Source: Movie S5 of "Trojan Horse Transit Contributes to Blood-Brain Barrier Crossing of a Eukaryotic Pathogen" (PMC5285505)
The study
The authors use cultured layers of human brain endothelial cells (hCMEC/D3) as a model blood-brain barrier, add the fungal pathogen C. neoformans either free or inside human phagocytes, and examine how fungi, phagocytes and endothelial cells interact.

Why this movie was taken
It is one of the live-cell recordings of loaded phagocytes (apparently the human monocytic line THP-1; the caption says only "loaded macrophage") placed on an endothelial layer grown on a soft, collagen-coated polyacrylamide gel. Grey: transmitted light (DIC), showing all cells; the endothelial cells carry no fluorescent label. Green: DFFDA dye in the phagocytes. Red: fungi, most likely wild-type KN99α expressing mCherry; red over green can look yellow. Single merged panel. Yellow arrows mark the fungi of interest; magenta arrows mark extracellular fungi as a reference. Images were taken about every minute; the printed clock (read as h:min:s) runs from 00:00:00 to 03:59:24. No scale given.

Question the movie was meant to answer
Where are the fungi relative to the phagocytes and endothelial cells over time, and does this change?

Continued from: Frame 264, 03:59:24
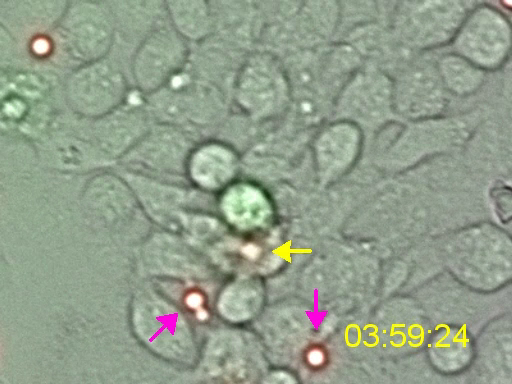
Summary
*Cryptococcus* can survive inside a phagocyte and leave without killing it, so a phagocyte resting on brain endothelium could deliver it to the barrier. At 00:00:00 a ruffled, DFFDA-bright phagocyte on the endothelial layer carries mCherry-positive cargo, probably a budded yeast. By 00:33:36 it has rounded up, and from about 00:23:48 DFFDA-poor domes form against it, probably persistent blebs or rounding cells of stressed endothelium. The cargo reaches the phagocyte's margin at 01:32:24, straddles it at 01:35:12 and lies outside its rounded body by 01:36:36. The host stays round and sharply bounded to 03:59:24; its DFFDA fades smoothly, as by bleaching, with no step at release, which fits non-lytic exit.

The fungus then shifts within the adjoining cell cluster, blurring and refocusing. Two domes there carry some DFFDA until 01:57:36 and lose it by 02:03:12, so a thin phagocyte lobe probably covered the exit site and then withdrew. The fungus stays behind and settles in a granular, DFFDA-poor body, most likely an endothelial cell. That cell probably respreads and retracts by turns, while other endothelial cells round up, especially after 02:42:24, some reversibly. Free yeasts pivot, slip and drift throughout, weakly held and never visibly engulfed; at 01:26:48–01:28:12 one pair even takes another's place beside the phagocyte.

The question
The movie answers the question partly. It clearly shows the fungus changing place: cargo overlaps the phagocyte at 00:00:00 and 00:53:12, crosses the edge of its body at 01:32:24–01:36:36, and lies outside an intact phagocyte at 01:46:24, 03:02:00 and 03:59:24, without re-uptake. Its destination is probably an endothelial cell: it remains within the granular body's outline while the free yeasts move independently (compare the arrowed fungi at 03:59:24). However, one merged view without an endothelial label or depth cannot exclude a yeast above, below or between cells, nor a brief stay in a dim phagocyte lobe before 02:03:12. The movie therefore supports, but does not prove, direct transfer, and it shows no crossing of the layer.

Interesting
1. Domes surround the loaded phagocyte well before release, and they last far longer than the one or two minutes in which ordinary blebs retract (PMC4632591). Contact might trigger endothelial rounding that helps receive the fungus; in Movie S6 of the same study, an endothelial cell that engulfs a free fungus also contracts. Confidence is low, because rounding later becomes widespread and could reflect light or culture stress. Test: label endothelial actin and membrane, compare empty and loaded phagocytes, and inhibit ROCK or myosin.

2. The dome nearest the exit site gains DFFDA from about 01:05:48, peaks near 01:14:12 and stays above its surroundings through release. The lower dome gains a little from about 01:28:12, both lose it together between 01:57:36 and 02:03:12, and the far-side dome never shares it. A phagocyte lobe may guide the fungus out and then withdraw. Confidence is moderate that the dye lies in or over these domes, low for its role. Test: confocal imaging with distinct membrane labels, plus photobleaching of the phagocyte's dye.

3. The first free pair still carries a bud that looks little enlarged after almost four hours: the distance between mother and bud centres changes by only about 5% from 00:26:36. Fungi in Movie S6 replicate in a similar culture, so this pair may be arrested by light or local conditions; alkaline culture medium also restricts growth of the wild type (PMC12188746). Confidence is moderate that growth is slight, low for the cause. Test: measure bud volume under reduced light and at different pH, with a viability dye.

